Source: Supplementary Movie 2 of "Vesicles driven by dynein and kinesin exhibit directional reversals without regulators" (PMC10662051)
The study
The authors build a cell-free system from purified motor proteins (a dynein-dynactin-BICD2 complex and the kinesin-3 KIF16B), artificial lipid vesicles and microtubules fixed to glass, and film transport along the microtubules.

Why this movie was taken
It is part of the basic description of the purified motors alone, before they are attached to vesicles. There are no cells and no vesicles. Full-length human KIF16B with a C-terminal eGFP tag, made in Sf9 insect cells, is perfused at about 1 nM with ATP into a flow channel and imaged by TIRF microscopy. White signal is eGFP, so it reports KIF16B. A single microtubule lies in the field but is not shown; its minus end is on the left. The channels also received 0.1 µm fluorescent beads as drift and colour markers; neither the labels nor the text say which spots, if any, are beads. One panel. The printed clock runs from 0 to 75 s over 188 frames (about 0.4 s apart, calculated from the clock); playback is 6x real time. Scale bar 5 µm.

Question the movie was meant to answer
How do individual KIF16B-eGFP signals behave over time on a microtubule, and do they change position, and if so in which direction and how far?

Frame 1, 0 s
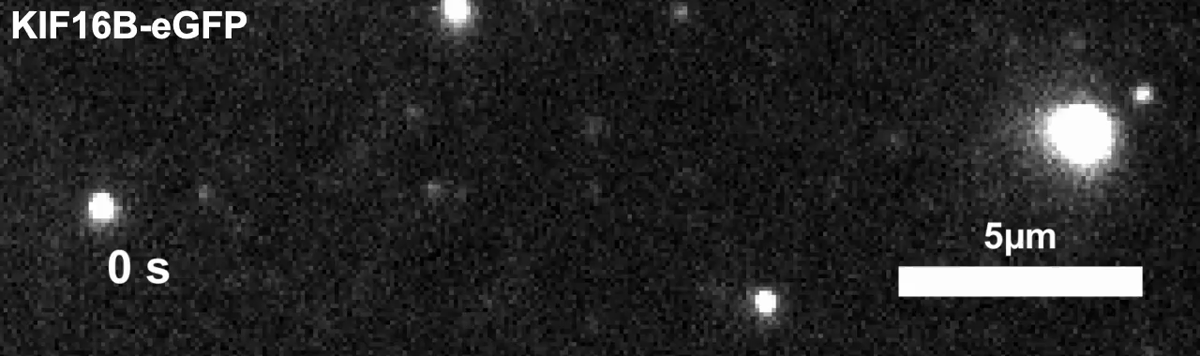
KIF16B, a kinesin-3, is the only motor here, and it meets a microtubule fixed to the glass in the presence of ATP. In cells it carries early endosomes toward microtubule plus ends, its C-terminal PX domain binding the lipid PI3P. From other work, dimeric kinesin-3 motors walk processively, using about one ATP per 8 nm step (PMC9364601), while many are monomeric or autoinhibited without cargo. The experiment therefore asks whether full-length KIF16B, with no vesicle to recruit or pair it, can bind and walk by itself. With the minus end on the left, plus-end-directed motors should move right.

At 0 s, eGFP-like signal sits in a few separate spots rather than coating a filament, as expected at about 1 nM, where few motors are bound at once; TIRF favours molecules held near the glass. The spots differ greatly in brightness, from barely above background to one saturated spot near the plus-end side with a small, dimmer neighbour. A dimer carries only two eGFPs, so the brightest spots are probably beads or motor aggregates, and the faint ones are better candidates for single motors. One frame cannot show which spots lie on the unseen microtubule, or which are walking, paused or stuck to glass.

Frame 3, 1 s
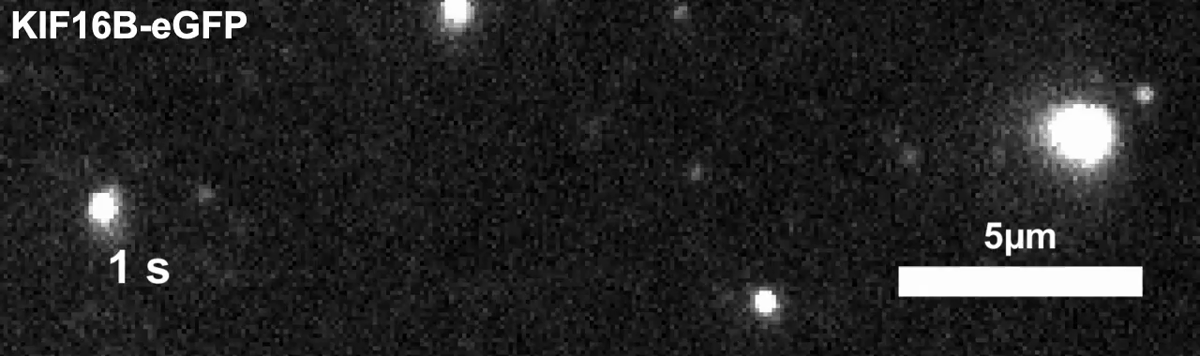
KIF16B is mostly exchanging between solution and the surface here, and sustained walking is not yet evident. Two faint spots toward the minus-end side have vanished by 1 s, while another has appeared near mid-field and stays in place over successive frames, long enough to suggest a molecule caught on the microtubule or glass. Losses this quick probably reflect brief contacts or molecules diffusing out of the TIRF layer, though eGFP bleaching or blinking could look the same.

One faint signal, short of the saturated spot, lies about 0.4 µm farther toward the plus end than a faint signal about 0.4 s earlier. That would be roughly 1 µm/s, plausible for a kinesin-3, but one step cannot separate walking from diffusion or a fresh landing.

The bright spots hold position, as beads or stuck aggregates would. The glow around the one nearest the minus end changes shape while its core stays put, perhaps from passing motors, so it is not transport.

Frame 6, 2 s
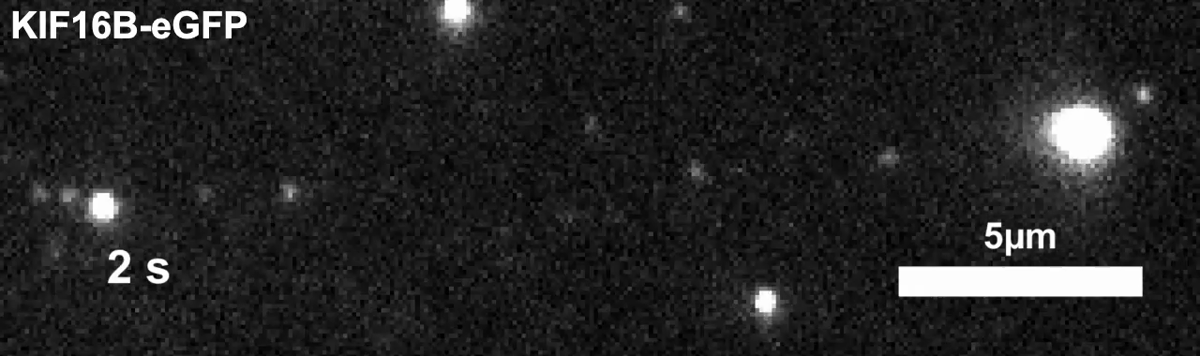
KIF16B is landing faster than it leaves over this second, and its positions begin to trace the hidden microtubule. Near the minus end, new faint signals appear on either side of the bright spot, roughly level with the faint one already there. Together with those at mid-field and near the saturated spot, they fall along a gently sloping line, which is probably the filament, since glass sticking should scatter.

The candidate walker short of the saturated spot shifted about 0.25 µm farther toward the plus end, then perhaps as much again while fading almost to background. Successive same-direction steps favour walking, at roughly 0.6 µm/s, over diffusion, though the last position is weak. By 2 s a signal lies about 1 µm behind on the same line, more likely a new landing than a backward jump.

Other molecules barely move, so binding alone does not guarantee stepping; they may be autoinhibited or stuck. Of the two signals nearest the minus end, one may have advanced 0.5 µm, or both may be fresh arrivals.

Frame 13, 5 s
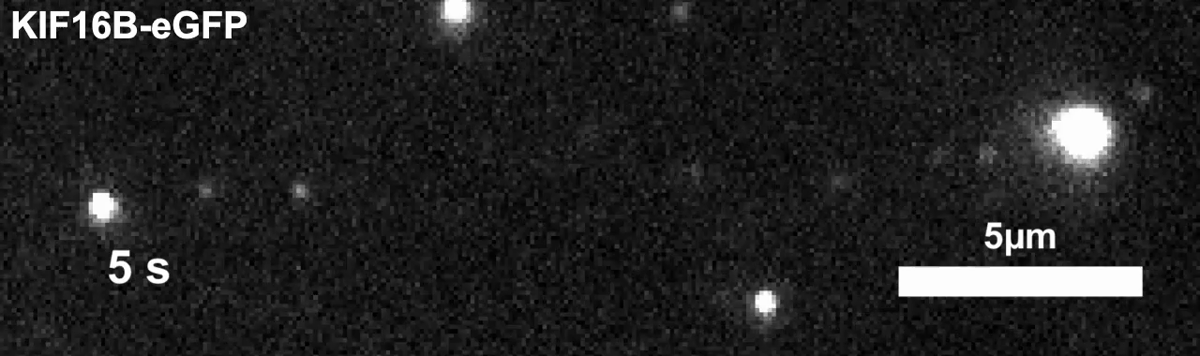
KIF16B now walks: individual motors, with no vesicle to recruit them, move processively toward the plus end. One signal appears short of the saturated spot and advances at each sighting along the inferred filament, about 1.7 µm in roughly 1.6 s. Another, beyond the slow molecules near the minus end, covers about 1.3 µm in 1.2 s, then disappears. Both average about 1.1 µm/s, faster than the earlier 0.6 µm/s estimate. Repeated steps in one direction argue against diffusion. At 8 nm per ATP, this implies roughly 140 steps per second, probably by dimers.

The second walker could have detached or bleached. At 5 s, a signal lies about 1 µm ahead of the first walker, too far for one frame's travel, so it is probably a new landing.

Other molecules on the same line stay at mid-field or creep only about 0.2 µm, suggesting inactive or stuck motors. A signal seen twice beside the line, at one site, is probably a glass-bound molecule blinking or a repeat landing.

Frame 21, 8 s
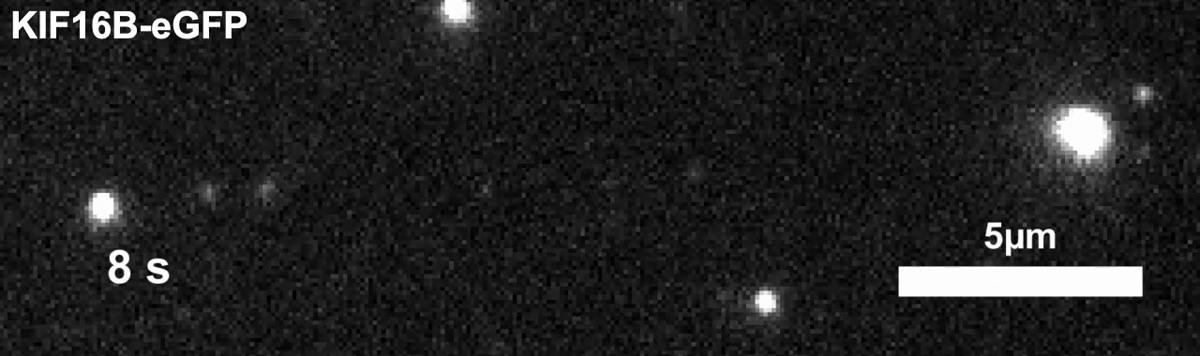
KIF16B now makes longer runs, and three motors step on the microtubule within these seconds. One starts where a molecule near the minus end had sat for about 4 s, creeping only about 0.3 µm, so that parked motor has probably begun to walk. It covers about 2.1 µm in 1.6 s, roughly 1.3 µm/s, and after one missed sighting a faint signal at 8 s lies about 1.1 µm further on, where it should be; a fresh landing is possible. A second lands further along and moves about 1.8 µm in 1.6 s. A third emerges on the plus-end side of the saturated spot and covers a similar distance to the edge of the view, so the filament continues past that spot. All head for the plus end without visible reversal, strengthening the case for processive dimers.

Meanwhile, other molecules near the minus end and at mid-field hold their places, although ATP and track are available. They may be autoinhibited, damaged or stuck, but the motor that left shows that a parked state can end.

A molecule well off the line stays for about 1.6 s and shifts only about 0.3 µm toward the plus end, through glass adsorption or slow creep on something unseen.

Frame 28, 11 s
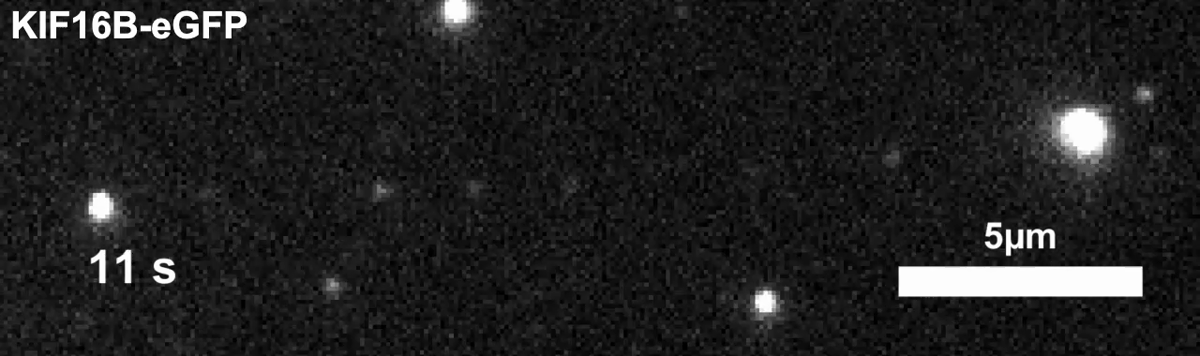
KIF16B loads the track densely: several motors walk toward the plus end in parallel, and runs that began before 8 s continue. The motor that landed near mid-field keeps about 1.1 µm/s and has now covered about 4.7 µm in 4.4 s. The one that set out from the parked site probably reaches a similar distance, holds for about 1.2 s, then moves on. A third, from the minus-end region, covers about 1.7 µm in 1.6 s. These distances suit a kinesin-3; in other work a truncated KIF16B dimer ran at about 0.95 µm/s for over 9 µm (PMC9364601).

Speed is not constant. Two motors about 0.5 µm apart advance together until the rear one nearly catches the front, leaving one resolvable signal. Pauses could reflect lattice defects, other bound motors or transient autoinhibition, though none is visible. The molecule that had long stood at mid-field is no longer distinguishable after a walker reaches its site, perhaps by coincidence.

The long-held molecule nearest the minus end loses most of its light within about 0.4 s, leaving a faint remnant at the same site, so eGFP bleaching fits better than complete detachment. About half a dozen signals remain on the line at 11 s. Off it, one molecule stays fixed, probably on glass.

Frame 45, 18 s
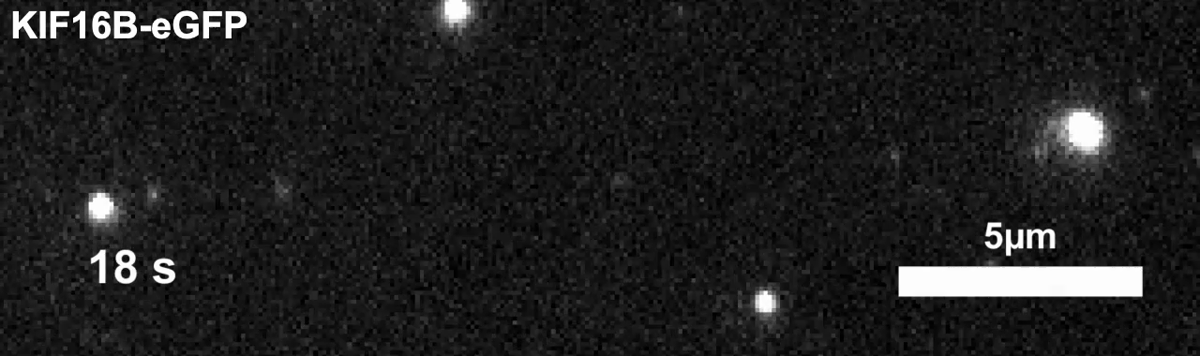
KIF16B finishes its long runs and the track thins, then new motors start. The walker from near mid-field goes on until about 12 s, completing roughly 5.8 µm in 5.2 s; another from the minus-end region covers about 4.3 µm in 4.4 s. By 13 s few signals remain, lost through detachment, eGFP bleaching or dimming. Molecules parked on the same line had stayed visible for about 10 s, so bleaching alone is unlikely to explain every short visit.

One new motor then advances about 2 µm toward the plus end in 1.6 s. Another, landing at mid-field near 15 s, moves about 1.5 µm in 2.8 s. It is visible at every sighting, advancing, holding for about 0.8 s, stepping on and slowing again, so it is one pausing motor rather than a series of replacements.

At 16 s, a signal appears on the plus-end side of the saturated spot, on the filament's projected path, then leaves that site by 18 s. The dim neighbour of the saturated spot fades gradually without moving, probably as several fluorophores bleach. The off-line molecule that had stayed fixed is lost near 12 s, and signals return nearby at shifted positions, so repeated landings now seem likelier there.

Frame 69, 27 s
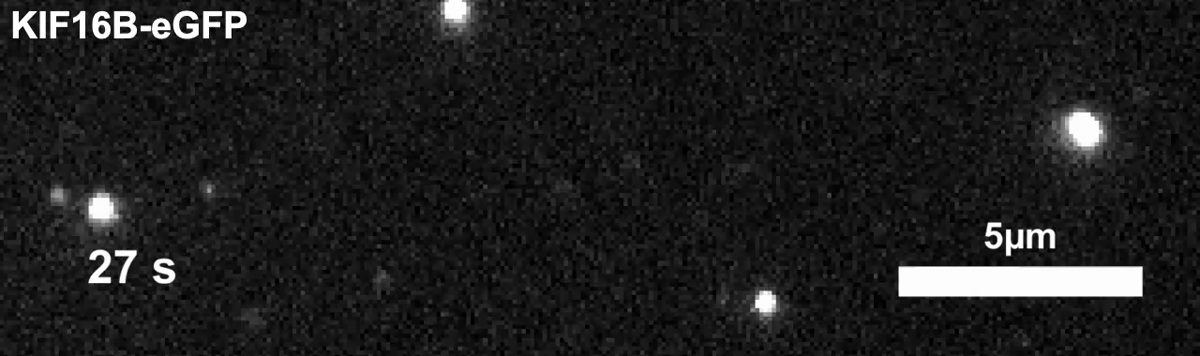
KIF16B shows one of its clearest long runs here: the mid-field motor that had been pausing walks on for another 3.5 µm in 4 s and is then lost, making about 5 µm in 6.8 s. Its overall 0.75 µm/s is slow because of the pauses; between them it keeps near 1 µm/s. Toward the minus end, another motor covers about 2.6 µm in 2.4 s. From about 20 to 22 s, two motors short of the saturated spot walk one behind the other at roughly 1.2 µm/s. No motors build up, and by 27 s fresh signals flank the bright spot nearest the minus end.

Off the line, a molecule advances about 1.6 µm toward the plus end in 1.6 s, then stops and holds its place for about 3 s. Steady advance is not what glass adsorption predicts, so a second unseen filament with similar polarity is likelier, even though only one microtubule is described.

Beyond the saturated spot, a signal recurs at one site until about 21 s, a stalled or glass-bound molecule. That site lies at the edge of the view, so it need not mark the filament's end. The saturated spot's dim neighbour keeps fading and is barely detectable by 27 s.

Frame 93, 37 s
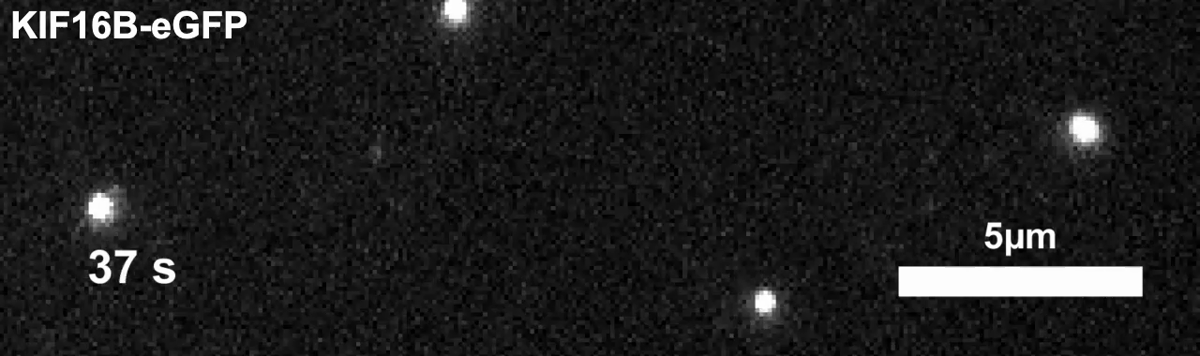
KIF16B loads the track in a burst, then nearly clears it, as chance landings at about 1 nM would produce. By 29 s at least five signals lie on the inferred filament. A motor near the bright spot closest to the minus end probably walks on past it, about 2.1 µm in 2 s. Another stands still for about 1.6 s from 29 s, then advances again; a third holds its site equally long further along.

Short of the saturated spot, one motor gives the clearest pause so far. It walks about 1.2 µm in 1.2 s, stands at one place for about 2.4 s, then sets off again and covers about 1.4 µm in 1.6 s by 37 s. It is seen at nearly every sighting, so replacement landings are unlikely. The motor stayed attached and resumed near its earlier speed, so the pause was reversible; a lattice obstacle or transient autoinhibition could cause it, and neither is visible.

Off the line near the minus end, a molecule creeps about 1.6 µm toward the plus end over about 4 s, again suggesting a second filament. By 37 s the track is almost empty; the clearest faint molecule lies elsewhere, probably on glass.

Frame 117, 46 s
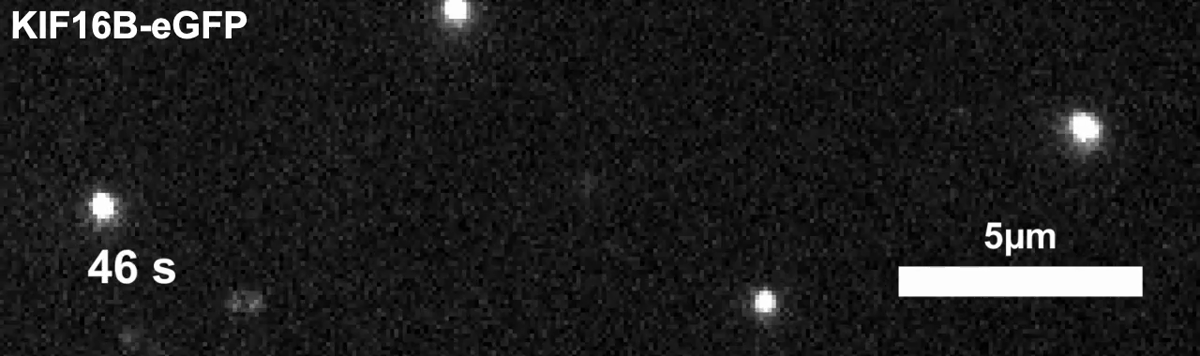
KIF16B is sparse on the main line here, usually one to three motors, while the region off the line near the minus end is at its busiest. By 40 s several signals lie along the main line, but by 42 s those between mid-field and the saturated spot are gone. Motors there make only short runs: three between the minus end and mid-field each advance about 0.7 to 0.9 µm in 0.8 s before being lost. Signals at 43 and 46 s lie 3.6 µm apart with no connecting series of sightings, so they are probably separate landings.

Off the line, motors fall on a curved row and walk along it. One covers about 1.2 µm in 1.2 s, about 1 µm/s, the speed seen on the main line. Another advances about 1.4 µm in 2.4 s, and a third stands for about 2 s, then creeps about 1.7 µm with a pause. All go the same way as motors on the main line. This makes a second, unseen microtubule of similar orientation far likelier than glass adsorption, although one molecule on the row holds its site for about 2 s.

The saturated spot has lost about three quarters of its measured light since the start, while the other three bright spots have lost a quarter or less. It is probably a bleaching eGFP aggregate, and the others better bead candidates.

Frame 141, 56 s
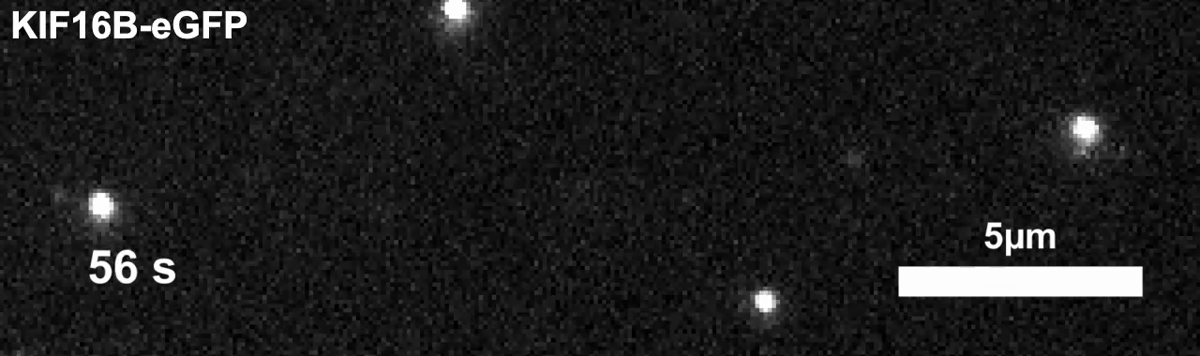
KIF16B resumes longer runs, after an interval with few motors on the track. The clearest one, short of the saturated spot, covers about 2.5 µm toward the plus end in 2 s, near 1.25 µm/s, holds its last position for one sighting and is lost at about 54 s. A signal beside the saturated spot at 56 s is probably a different motor, since nothing lies on the path for more than a second before it. Behind this walker, a second molecule stays faintly lit at one site from about 53 s onward, so a motor can pass along the same stretch on which another stands still.

Beyond the saturated spot, signals from 47 to 50 s are best explained by one motor that steps out from beside it, pauses for about 1.2 s, then moves on, about 1.4 µm in all. This again supports a filament continuing there.

Near the minus end, a motor advances almost 1 µm in 0.8 s up to the bright spot, then barely moves from 54 to 56 s, so walking and standing can occur in one molecule.

Off the line, one motor moves about 0.8 µm in 0.8 s near 48 s and another about 0.9 µm in 0.8 s near 52 s, both toward the plus end, as expected of walking on a second filament.

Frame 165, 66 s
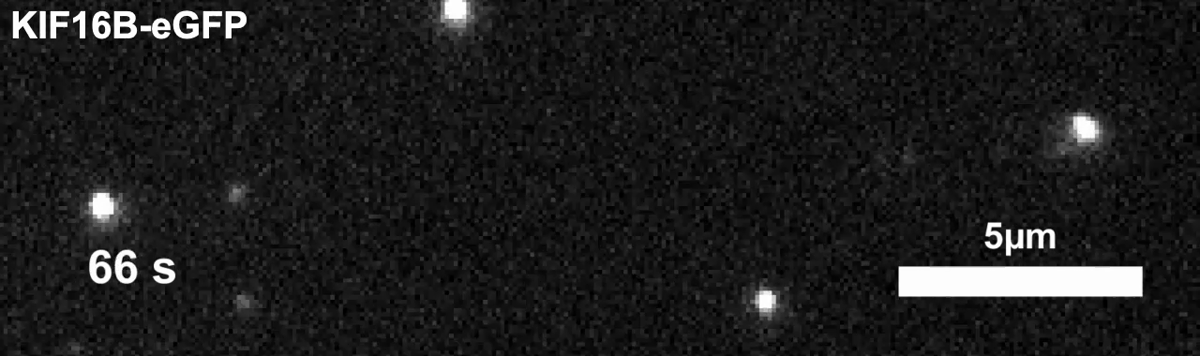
KIF16B loads the track again, to its busiest in many seconds though not beyond its early peak near 9 s, then almost vacates it. At 58 s six signals lie along the line, with a seventh beyond the saturated spot. Several are walking: one from mid-field covers about 2 µm in 2 s, another near the minus end about 1.4 µm in 2 s, and one beyond the saturated spot about 1.6 µm in 2.4 s with a slow stretch. The minus-end walker may be the molecule that had barely moved, resuming, though the bright spot hides the start. By 59 s hardly any motor is distinguishable.

Other motors stay on without walking. One at mid-field, present by 59 s, holds its site for almost 5 s and creeps only about 0.2 µm. A clear, bright signal at 64 s also stands still for about 1.2 s and is lost. The weak signal about 1.7 µm closer to the plus end within 0.8 s would need 2 µm/s to be the same motor, so it is probably another, just starting to walk.

Off the line, one molecule stays about 2 s at one site, while another on the same curved row advances about 0.8 µm toward the plus end in 1.2 s. A second filament carrying both parked and moving motors fits this better than glass alone.

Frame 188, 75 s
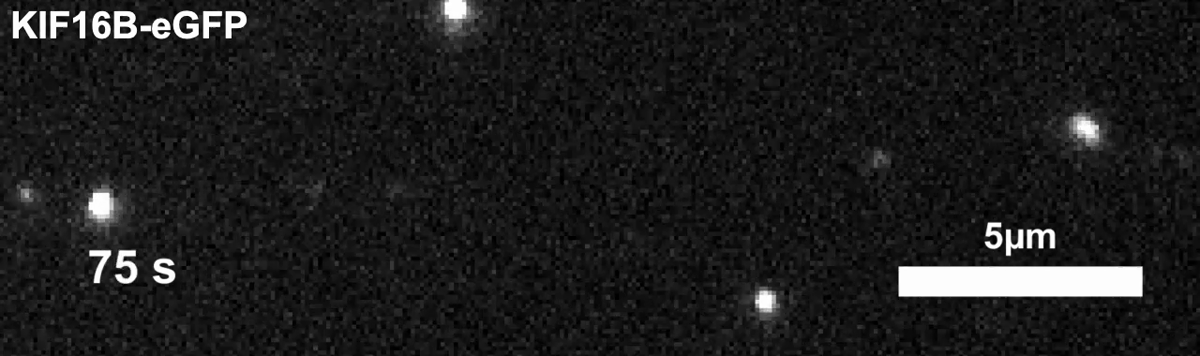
KIF16B keeps cycling between landings and plus-end-directed runs to the end of the movie, and never accumulates. From 66 to 68 s, one short of the saturated spot advances about 1.8 µm in 2 s, then stands for over a second before it is lost. Near the minus-end side, another covers about 1.4 µm in 1.2 s. From 73 to 75 s, one can be followed from just short of the saturated spot to just past it, and a signal further out by 75 s makes about 2.5 µm in 2.4 s, so the track continues there.

One place about 4 µm short of the saturated spot is weakly and intermittently lit from 66 to 73 s. It may hold a stalled, blinking motor, or be a site where motors repeatedly land or pause. The signal there at 75 s is different: a motor has just walked about 1.5 µm in 1.2 s to reach it.

Off the line, three signals at 67 s form a row, and near 72 s one motor on that row advances about 1.1 µm in 1.2 s toward the plus end, supporting a second unseen filament.

The saturated spot keeps only about 15% of its starting light at 75 s, against roughly 80% for the other bright spots, as expected if it alone is a bleaching eGFP aggregate.

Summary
KIF16B binds a glass-fixed microtubule and walks along it with ATP present, without vesicles or lipid. At about 1 nM, landings are sparse, and the hidden track shows only as a gently sloping line of sites. At 0–1 s most contacts are brief; by 2–5 s individual signals step repeatedly toward the plus end. Around 8–12 s the track is busiest and several motors walk in parallel, some for 4–6 µm. Later, two to four motors are usually bound, and the bursts near 29, 40 and 58 s are no larger than chance landings would give. Many visits last a second or two, but some walkers stay 4–7 s and parked molecules up to about 10 s. Loss could mean detachment, bleaching or dimming. Some motors pause and resume. A second curved row near the minus end also carries motors the same way, so a second unseen microtubule is likely. From other work, such steady walking is typical of kinesin-3 dimers; this movie does not measure stoichiometry.

The saturated spot loses about 85% of its light by 75 s and is probably a bleaching eGFP aggregate; the other three bright spots lose roughly 20% and are better bead candidates.

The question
Individual KIF16B signals appear, often move, and disappear. The moving ones go toward the plus end, given the stated polarity, with a typical advance of about 0.4 µm per 0.4 s, or 1 µm/s; uninterrupted runs reach about 1.3 µm/s, and pauses lower the average. Apparent backward steps are irregular and fit neighbouring motors being confused; in the companion dynein movie, motion goes the other way. Many runs cover 1–2.5 µm, and the longest followed reach about 5–6 µm, at 7–12 s and 15–22 s. These are minimum lengths, because bleaching and lost sightings cut them short. A truncated KIF16B dimer measured elsewhere ran at 0.95 µm/s for about 9 µm (PMC9364601). The best evidence is the parallel runs at 5–12 s and the single long run at 15–22 s.

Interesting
First, full-length KIF16B moves without cargo while other molecules on the same line barely move, and one parked near the minus end for about 4 s probably then walked. This could mean reversible autoinhibition, or a mixture of monomers, dimers and damaged motors. I am confident of the mixed behaviour, not the cause. Bleaching-step counting, mass photometry and tail-truncated mutants would test it.

Second, single motors pause and resume. The clearest, at 32–37 s, walks, stands for about 2.4 s and walks on, short of the saturated spot. Other motors stand at several different places, including one about 4 µm short of that spot from 66 to 73 s. Lattice defects or a reversible inactive state could explain this; confidence is low. Faster imaging and repaired or deliberately damaged microtubules would help.

Third, the signals off the line are mostly not random glass landings: they fall on a curved row, and several advance about 1 µm toward the plus end, for example at 20–22, 43–44 and 52 s. The description names one microtubule, so showing the tubulin channel would decide.

